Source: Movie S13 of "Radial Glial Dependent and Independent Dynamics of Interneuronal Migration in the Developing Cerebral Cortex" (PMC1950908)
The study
The authors live-image interneurons, which are born in the ganglionic eminence and enter the developing cerebral wall, to learn how they move and become positioned there. Other movies also label radial glia in red; this one shows interneurons only.

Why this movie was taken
It gives a wide view of the whole interneuron population in a vibratome slice of embryonic day 16 cerebral cortex from Dlx5/6-cre-IRES-EGFP mice, with no experimental perturbation described. In this line only interneurons generated from the ganglionic eminence express EGFP (green). Slices were imaged soon after cutting on an inverted confocal microscope with a live-cell incubation chamber. Single panel; one image every 8 min, 85 frames, 11.2 h in total. No clock or scale bar is visible. The compass of white arrows gives directions: pial surface (Pia) up, ventricular surface (VS) down, ganglionic eminence (GE) left, cortex (CX) right. The text at the bottom is the authors' caption.

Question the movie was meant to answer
In which directions, and in what ways, do interneurons move in different parts of the cerebral wall?

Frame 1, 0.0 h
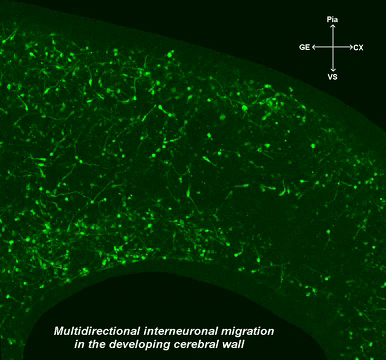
Interneurons born in the ganglionic eminence are spreading through the embryonic day 16 cerebral wall, and only they carry EGFP here. The radial glia, progenitors and locally born excitatory neurons that make up the rest of the wall are unlabelled. From other work, these interneurons migrate by extending a leading process, often branched, that samples guidance cues. The nucleus then jumps forward, driven by microtubules and actomyosin, and the rear retracts. Tangential travel brings them from the eminence into cortex, while radial or oblique turns distribute them between layers. The movie asks how these modes and directions vary with depth.

The population is already well into the cortex. Cells concentrate in a deep band just above the ventricular lining, probably the subventricular and lower intermediate zones, and in a superficial band below the pia, probably around the cortical plate and marginal zone. Fewer cells occupy the wall between them. The deep band is densest toward the eminence and thins into cortex, as expected for a stream fed from that side. In the sparse middle, single cells extend long processes, some branched, along tangential, oblique and radial axes. This suggests several routes coexist, but one frame cannot show which way, or whether, each cell is moving.

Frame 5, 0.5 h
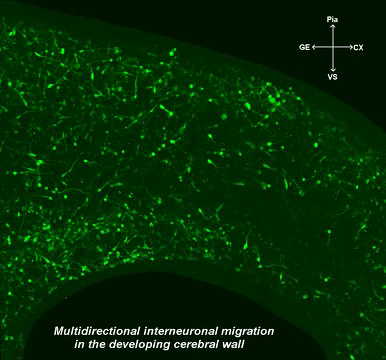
The interneurons are actively migrating, and neighbours at the same depth take different routes. In the middle of the wall, two cells that began side by side have separated: one moved toward the pia along its roughly radial process, while the other travelled tangentially into cortex. Nearby, somata follow long oblique processes toward pia and cortex, advancing over successive frames while small round neighbours barely move. These processes can therefore be read as leading. Each soma is probably being drawn into the path its process has already explored, though nuclear jumps are not resolved here.

Near the cortical end of the deep band, one cell has also moved obliquely outward and now points a process at the pia, consistent with the deep stream supplying upper layers. Traffic runs the other way as well: just above that end of the band, two mid-wall somata descend along processes already pointing at the ventricle, one angled into cortex and the other back toward the eminence. Such divergence argues against one local cue steering every cell alike; differing receptors or substrate contacts could explain it. The two-band distribution is unchanged. Within the crowded bands I cannot follow cells confidently.

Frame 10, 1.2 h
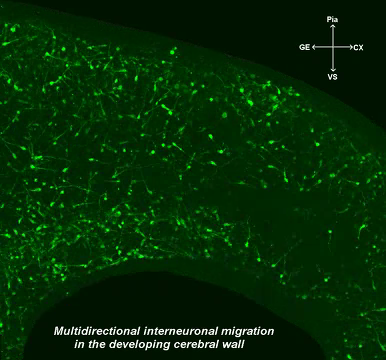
Some interneurons now travel pia-ward and back toward the ganglionic eminence, adding another return heading to migration in the mid-wall. Just above the deep band, one soma moves obliquely along a process pointing pia- and eminence-ward, and two cells near the eminence end of the field advance the same way. Meanwhile, a neighbour moves pia- and cortex-ward behind a process that has lengthened and apparently branched ahead of it. A branch probably lets the cell compare paths before the nucleus commits.

Headings also change in transit. One of the two cells that were descending bends its process into cortex on reaching the upper edge of the deep band, and its soma follows, turning from descent to tangential travel between about 0.7 and 1.2 h.

Process growth and soma movement are also separable. At the cortical end of the deep band, one cell lengthens its pia-directed process while its soma stays put, probably exploring before translocation. Conversely, an oblique mid-wall cell shortens its process with little soma advance, which shows that such processes do not always lead a moving cell. Farther into cortex, an isolated cell keeps a process pointed at the ventricle but has not moved.

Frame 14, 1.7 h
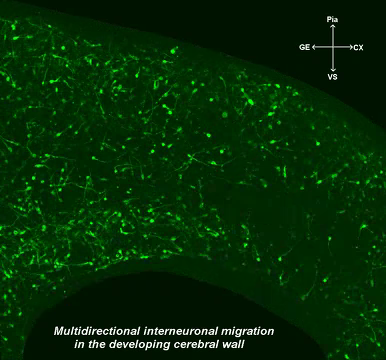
Ventricle-directed migration now includes an isolated cell: in the sparse wall toward cortex, the cell whose process already pointed at the ventricle begins moving down it at about 1.5 h, while round neighbours hold still. That supports the process having been a leading one before the soma moved.

At the cortical end of the deep band, another interneuron moves pia- and cortex-ward along its oblique process. Its soma closes on a tip that hardly advances, so the nucleus is catching up with a process already in place. A cell just above the deep band barely shifts at first, then makes most of its pia-ward advance in about one 8-min step near 1.5 h. This fits saltatory nuclear translocation, probably driven by actomyosin, although the nucleus itself is not labelled.

Near the eminence, two mid-wall cells travel tangentially into cortex behind parallel processes. In the deepest row, beside the ventricular lining, somata instead slide along the surface in both directions, one into cortex and one back toward the eminence. All these directions thus coexist within half an hour, while the two-band distribution persists.

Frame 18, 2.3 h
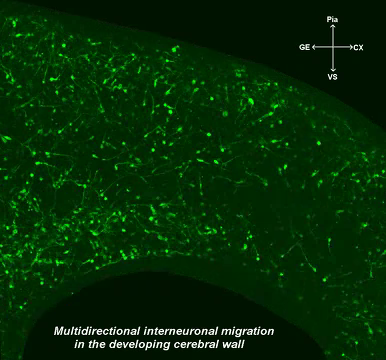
The interneurons now show that one cell can climb out of the deepest layer and change heading within half an hour. Toward cortex, a soma near the ventricular lining rises pia- and cortex-ward along the curved process it had extended. As it climbs, that process swings round to point pia- and eminence-ward, and by 2.3 h it is long and straight. The soma has just begun to follow, so the new heading was set in the process first. It covers about twice the distance of most moving cells over the same time.

Process growth and soma movement are separate steps elsewhere too. Just above the deep band, one cell holds its soma nearly still while its pia- and cortex-directed process lengthens from about 1.9 h; the soma shifts toward that process only in the last interval. This supports exploring first and translocating later.

Near the eminence, two mid-wall somata advance together toward the pia and back toward the eminence along parallel processes, so outward and return traffic coexist. Below them, two cells with cortex-pointing processes stay almost in place, one lengthening its process, as expected if they are between nuclear jumps. The isolated ventricle-directed cell barely advances, which suggests a pause.

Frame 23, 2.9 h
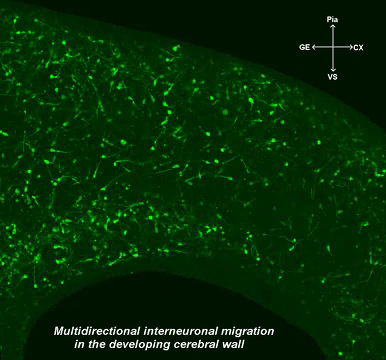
The interneurons are cashing in earlier exploration: somata that had been waiting now jump. Near the eminence, the two mid-wall cells with cortex-pointing processes stay still until about 2.5 h, then advance into cortex, the upper mainly by 2.7 h and the lower by 2.8 h, while the lower cell's process shortens ahead of it. This supports my reading that they were between nuclear jumps. The offset timing suggests each cell runs its own cycle.

Traffic between the deep band and mid-wall runs both ways. One cell slips toward the ventricle along its descending process, while a neighbour rises pia-ward behind a straight one. Just above the band, another cell greatly lengthens its cortex-directed process with little soma advance.

In the sparse wall toward cortex, the cell that had climbed from the ventricular side travels steadily along its straight pia- and eminence-pointing process, completing the turn that its process had made first. By 2.9 h it halts beside another soma, with a new process reaching toward the eminence. The ventricle-directed cell resumes its descent, so its halt was a pause.

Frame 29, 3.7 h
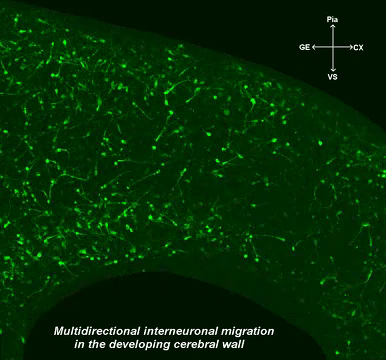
The interneurons are also feeding traffic back from the mid-wall and cortex, so the deep band is not a one-way route. In the lower mid-wall, one soma moves obliquely toward the ventricle and eminence behind a process that lengthens ahead of it. At the cortical end of the deep band, a bright soma, probably the cell that climbed and turned earlier, advances back toward the eminence between about 3.2 and 3.5 h while its process extends far in front, so it now travels tangentially. Just below it, a cell stays put and grows a process pia- and cortex-ward.

Exploration without translocation continues: near the eminence, one cell greatly lengthens its cortex-directed process while its soma hardly moves, and a superficial cell does the same obliquely toward the pia. Above the deep band, another soma edges pia-ward below two diverging processes, probably branches sampling alternative paths. The isolated ventricle-directed cell keeps sinking toward the ventricle until about 3.6 h, growing dimmer as it goes, so it is probably also leaving the focal plane.

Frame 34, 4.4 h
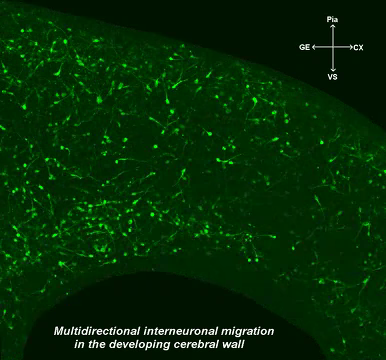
The interneurons include more clear cases of travel toward the ventricle and back toward the eminence. In the upper mid-wall, one cell moves steadily ventricle- and cortex-ward behind a process it had already pointed that way, a descent independent of the isolated cell, which fades from view by about 4.3 h. At the cortical end of the deep band, the bright soma waits until about 4.1 h, then steps toward the eminence along its long process. This strengthens my reading of that process as its own, and the pause-then-jump again fits saltatory nuclear movement.

Outward travel continues alongside. In the upper mid-wall, one soma creeps pia-ward up a long process that reaches toward a still neighbour, and the process shortens as the gap closes. Toward cortex, another slides pia- and eminence-ward along its process by about 4.1 h. Exploration continues too: just below the bright cell, a neighbour holds its soma quite still and keeps its pia- and cortex-directed process, whose faint far end lengthens from about 4.1 h.

Superficially, one soma climbs obliquely pia- and cortex-ward, leaving a still neighbour whose process points at the pia.

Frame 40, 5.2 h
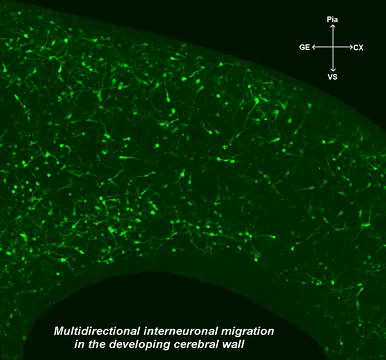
The interneurons keep alternating between waiting and moving, and one mid-wall cell near the eminence shows the cycle clearly. Its soma stays put until about 4.7 h, then tapers into its long cortex-directed process, steps forward by 4.9 h and nearly stops again. The process ahead shortens, so its tip did not advance in step. This fits a nuclear jump, probably pulled and pushed by the cytoskeleton.

Directions remain mixed. In the sparse wall toward cortex, another soma descends gradually ventricle- and cortex-ward, while the superficial climber continues obliquely toward pia and cortex past its still neighbour. In the deep band near the eminence, one soma appears to advance cortex- and slightly pia-ward behind an oblique process, although crowding limits tracking.

Exploration also points both ways. A nearly still superficial cell appears to extend a long process toward ventricle and eminence, whereas a stationary cell beyond the deep band's cortical end lengthens one toward pia and cortex. The bright eminence-directed cell is now pausing.

The population has shifted too: the row nearest the ventricular lining now holds only about a third of the somata it began with, its loss steepest after about 4 h. Cells have probably left it outward or along the surface, although death or loss from focus could look alike.

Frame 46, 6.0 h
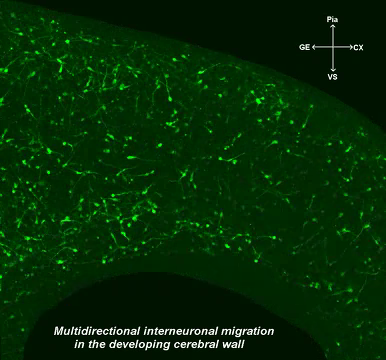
The interneurons continue the wait-then-jump cycle, now with cleaner timing. At the upper edge of the deep band near the eminence, one soma stays nearly still while its cortex-directed process lengthens, then makes its main jump between 5.6 and 5.7 h and creeps on. Its process still reaches far ahead, so growth and nuclear advance probably overlap here. A mid-wall neighbour instead glides gradually into cortex, so some soma movement looks smoother at 8-min sampling.

Descent continues as well: higher in the wall near the eminence, an elongated soma slides ventricle- and cortex-ward along its process until about 5.6 h, then rounds up and pauses.

Superficially, the climber advances farther toward pia and cortex. The nearly still cell beyond it loses its long ventricle- and eminence-directed process by about 5.6 h without following it, probably another abandoned path, although loss from focus is possible. The bright eminence-directed cell is still paused.

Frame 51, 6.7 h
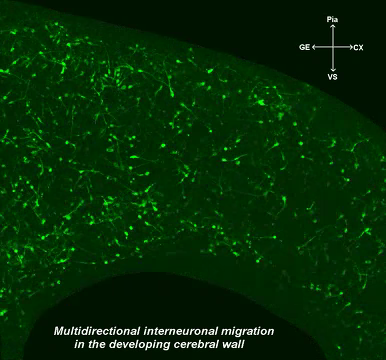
The interneurons now show how a heading can change without the soma moving. At the upper edge of the deep band near the eminence, one soma stays put while its short cortex-pointing process gives way by about 6.4 h to an oblique pia- and cortex-directed one, which is still present at 6.7 h. It probably replaced one leading branch with another, though overlap in this crowded band leaves ownership slightly uncertain.

Opposing traffic shares the mid-wall. One soma moves back toward the eminence along its process until about 6.4 h, then stops, against a slight cortex-ward shift of the tissue. A neighbour appears to move the other way, toward cortex and pia.

Superficially, one cell climbs gradually pia-ward behind a nearly radial process. In the sparse wall toward cortex, another soma apparently descends, and its process now curves ventricle- and eminence-ward, possibly a turn in progress. The bright eminence-directed cell remains paused, its visible process now shorter.

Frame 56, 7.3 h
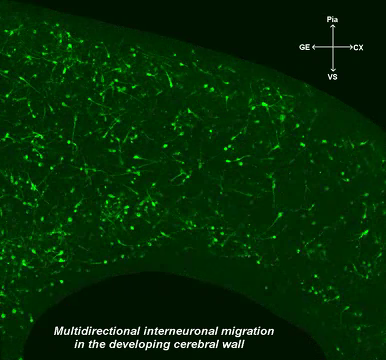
The interneurons in the sparse wall toward cortex now confirm the turn I had left open. The descending soma slides gradually ventricle-ward and slightly eminence-ward along its curved process, so its body has followed the new heading that its process had already taken. Pia-ward of it, another cell shows a straight ventricle-pointing process and appears to descend, though its earlier path is unclear.

Mid-wall neighbours near the eminence head in opposite directions. One soma barely moves while its cortex-directed process greatly lengthens, which is exploration again. Just below, another holds still until about 7.1 h, then appears to step back toward the eminence by 7.2 h, against the slight cortex-ward tissue shift. This fits nuclear saltation, probably with each cell reading cues through its own receptors and branches.

Superficially, the climber gradually approaches the pia as its soma closes on a process tip that hardly advances. The bright eminence-directed cell remains paused.

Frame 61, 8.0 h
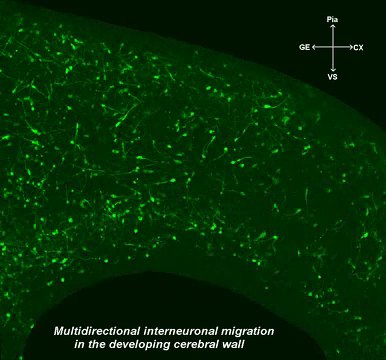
The interneurons in the sparse wall toward cortex are returning cells to the deep layers. The soma that turned earlier keeps sliding ventricle- and eminence-ward, and by 8.0 h it lies at the cortical end of the deep band, beside the still-paused bright cell. The second cell, pia-ward of it, also descends along its straight process, which settles my earlier uncertainty. A third soma drifts back toward the eminence along a process already pointing that way, against the slight tissue shift. In all three, the existing process predicted the heading.

Nearer the eminence, one soma does the opposite, advancing steadily pia- and cortex-ward behind a long oblique process. In the central wall, neighbouring somata barely move while one sends a process into cortex and another apparently extends one ventricle- and eminence-ward. Superficially, a bright cell stretches a curved process toward cortex and pia with little soma advance. Mixed headings at one depth probably reflect differences in each cell's receptors or substrate contacts.

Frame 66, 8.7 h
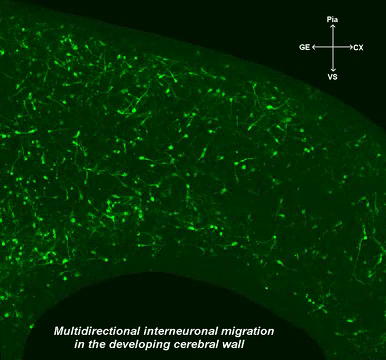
The interneurons keep sending return traffic into the deep band while neighbours move outward. The soma that had turned now slides along the band toward the eminence, past the bright cell, which stays paused but bears a curved process on its eminence side and another pointing at the ventricle. So at least one returning cell has switched to tangential travel on arrival. The third soma continues eminence- and slightly ventricle-ward.

In the mid-wall, two neighbours also move gradually back toward the eminence along processes that already reached that way, against the slight tissue shift. Pia-ward of them, the outward-moving cell advances in two bouts, one from 8.0 to about 8.3 h and a second between 8.4 and 8.5 h, then rounds up and stops by 8.7 h with its oblique process still ahead. Probably its nucleus moves in steps and has paused without the heading being lost.

Exploration continues: far into cortex, a nearly stationary bright cell lengthens a straight process toward the ventricle. Near the eminence, another apparently exchanges an oblique process for tangential ones with little soma movement, perhaps reorienting.

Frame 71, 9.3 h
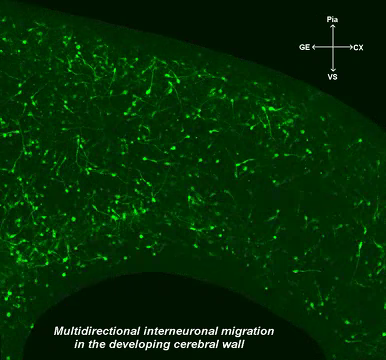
The interneurons are again converting exploration into travel, and deep and superficial cells do so in different directions. Far into cortex, the bright cell that had lengthened a ventricle-directed process now elongates and slides into it while the tip barely advances, so the process preceded the descent. Near the eminence, a soma just above the deep band holds still while its cortex- and ventricle-directed process lengthens, then steps along it mainly after 9.2 h, probably a nuclear jump.

The outward-moving cell that had paused resumes and now reaches the superficial wall, climbing pia- and cortex-ward until about 9.2 h. Its process turns from oblique to nearly radial and reaches farther toward the pia, so tip and soma have both advanced. In the mid-wall, one cell steps back toward the eminence at about 9.0 h, then pauses. Deep in cortex, a cell moves cortex-ward and exchanges an oblique process for a straight tangential one, probably reorienting along the band.

A nearly still superficial cell largely loses its curved process, probably an abandoned path. The bright eminence-directed cell remains paused; its ventricle-pointing process disappears by about 9.2 h while its curved eminence-side one stays.

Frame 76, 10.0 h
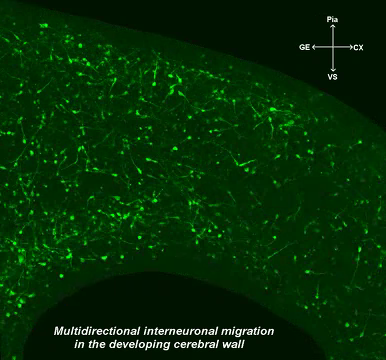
The interneurons again turn new headings into journeys, clearest in deep cortex: the cell that had swapped an oblique for a tangential process now follows it into cortex, advancing until about 9.7 h and then pausing. This supports my reading that the swap was a reorientation.

Far into cortex, the descending cell shows the complementary phase. Its soma shortens and stays nearly still while its process lengthens toward the ventricle, probably re-extending before another nuclear advance.

Nearer the eminence, one mid-wall soma travels pia- and eminence-ward as its process lengthens ahead, beside a neighbour edging into cortex. Another climbs gradually toward the pia, closing on a tip that hardly moves. The climber that came from the mid-wall likewise rises more slowly along its nearly radial process.

The bright eminence-directed cell remains in place and keeps its curved process on the eminence side. A strand on its pia side leads to a separate soma farther out, so it probably belongs to that neighbour. A cell that holds its position but keeps a process may be waiting for a cue, or may be settling.

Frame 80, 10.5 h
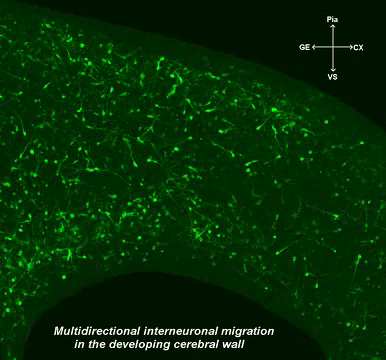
The interneurons keep moving toward the eminence and the pia. In the mid-wall near the eminence, the soma that had paused since about 9.1 h starts again after 10.0 h and slides back along its existing tangential process, most of the way by 10.4 h, until it meets another soma lying in its path. A faint strand remains on the cortex side. It could be a trailing process not yet withdrawn or a process of the second cell, so the movie does not show how the rear behaves.

The superficial cell on the nearly radial process lengthens its body first, then gathers near the pia by about 10.5 h, its largest movement in several hours and probably a nuclear jump. Two mid-wall somata also rise along their pia-directed processes.

In the upper mid-wall toward cortex, what looked like one bent cell resolves into two: one backs pia- and eminence-ward, while the other edges cortex-ward.

Far into cortex, the descending soma moves ventricle-ward again, supporting my reading that its process lengthened before another advance. The bright eminence-directed cell is still paused, holding a curved process on the eminence side.

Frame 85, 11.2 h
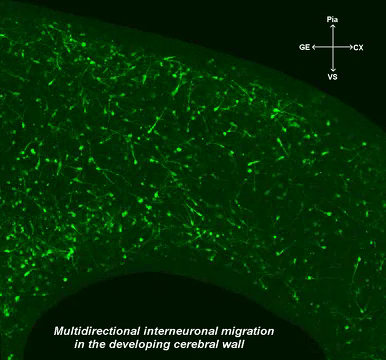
The interneurons end the recording still active, and one shows travel changing with depth. The superficial cell that climbed its nearly radial process, having come from the mid-wall since about 7.5 h, lies parallel to the pia from about 10.9 h, stretched toward cortex. It has probably switched to tangential travel in or near the marginal zone.

In the mid-wall near the eminence, an elongated body resolves into two somata. One steps pia-ward between 10.9 and 11.1 h; the other stays put, bearing a forked cortex- and ventricle-directed process where the faint strand had been. Pia-ward of them, another soma waits, then moves mainly between 10.7 and 10.9 h along its oblique process, again resembling nuclear saltation.

Far into cortex, two deep somata return toward the eminence by more than the local tissue shift, while a superficial one apparently descends. The bright eminence-directed cell has still not moved since its last step at about 4.3 h.

Both bands persist, but the population is not where it began. The row nearest the ventricular lining still holds well under half of its starting somata, while the wall just above the deep band holds about 40% more. Net outward movement probably contributed, although arrivals from the eminence and changes of focus cannot be separated from it.

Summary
Interneurons born in the ganglionic eminence, the only EGFP-labelled cells, migrate through the cortical wall by extending a process, pausing, then moving the soma along it. Processes often preceded and predicted soma travel, although some vanished without being followed. At 0.0 h the cells formed deep and superficial bands with a sparser middle. By 0.5 h neighbours had diverged pia-ward, into cortex, and down toward the ventricle, one of the descending cells also heading back toward the eminence. Single journeys joined several headings. One cell descended, then turned into cortex (0.0–1.7 h). Another climbed from the ventricular side, swung toward the eminence and probably continued tangentially (1.7–4.3 h), then stayed in place to the end. A third descended, reached the deep band and ran along it toward the eminence (6.7–8.7 h). A fourth rose from the mid-wall to lie parallel to the pia (7.5–10.9 h). Waiting somata jumped at 2.5–2.9, 4.7–4.9 and 5.6–5.7 h, while others glided.

Known mechanisms suggest that cytoskeletal forces move the nucleus [PMC7642122], but neither was labelled. Both bands persist broadly at 11.2 h. However, the row nearest the ventricular lining fell to about a third of its somata by 5 h and stayed sparse, while the wall just above the deep band gained about 40%.

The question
Interneurons move in all directions the view can resolve: into cortex, back toward the eminence, pia-ward, ventricle-ward and obliquely. Depth changes the mixture. In the row beside the ventricular lining, roughly three quarters of moves in the first half were tangential, in both directions. In the deep band, mid-wall and superficial zone, tangential and radial moves were mixed throughout. The deep band sends cells outward and receives returning ones (0.5, 2.9, 3.7, 8.0–8.7 h). Followed superficial cells mostly climbed obliquely or radially (4.4–7.3, 10.5 h), with one probable tangential switch (10.9–11.2 h). Modes include process exploration, saltatory or smoother soma movement, long pauses and turning.

The movie answers clearly that migration is multidirectional, and partly how it varies with depth. Crowding breaks many tracks, layers are unlabelled and the view is single-plane, so proportions are rough, and substrates are invisible. Tissue also creeps, pia-ward in the early mid-wall and later into cortex, so small displacements there may be passive.

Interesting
First, cells change heading by redirecting or exchanging processes before the soma follows (1.7–2.9 h; 6.4–6.7 h while the soma waits; 9.3 h, followed by travel until 9.7 h). Branch selection may set direction before the nucleus commits. I am fairly confident of the order in the isolated cells, less so where cells overlap. Sparse labelling with a centrosome or nuclear marker, plus laser ablation of one branch, would test this.

Second, some cells return to the deep band and head eminence-ward along it (6.7–8.7 h). They could be re-entering a stream to try another route, rather than making errors. I am confident of the return in a few cells, but not of its purpose. Photoconverting single cells and following them longer, then identifying their subtype and final layer, would test it.

Third, the row nearest the ventricular lining loses most of its cells within about 5 h. Cells may leave this zone faster than the eminence resupplies it once sliced; more of those I could follow moved outward than inward. Focal drift or cell loss could look alike, and a second slice (Movie S14) showed no comparable loss by a rough count, so my confidence in the cause is low. Volumetric tracking with a death marker, comparing slices that retain or lack the eminence, would separate these.

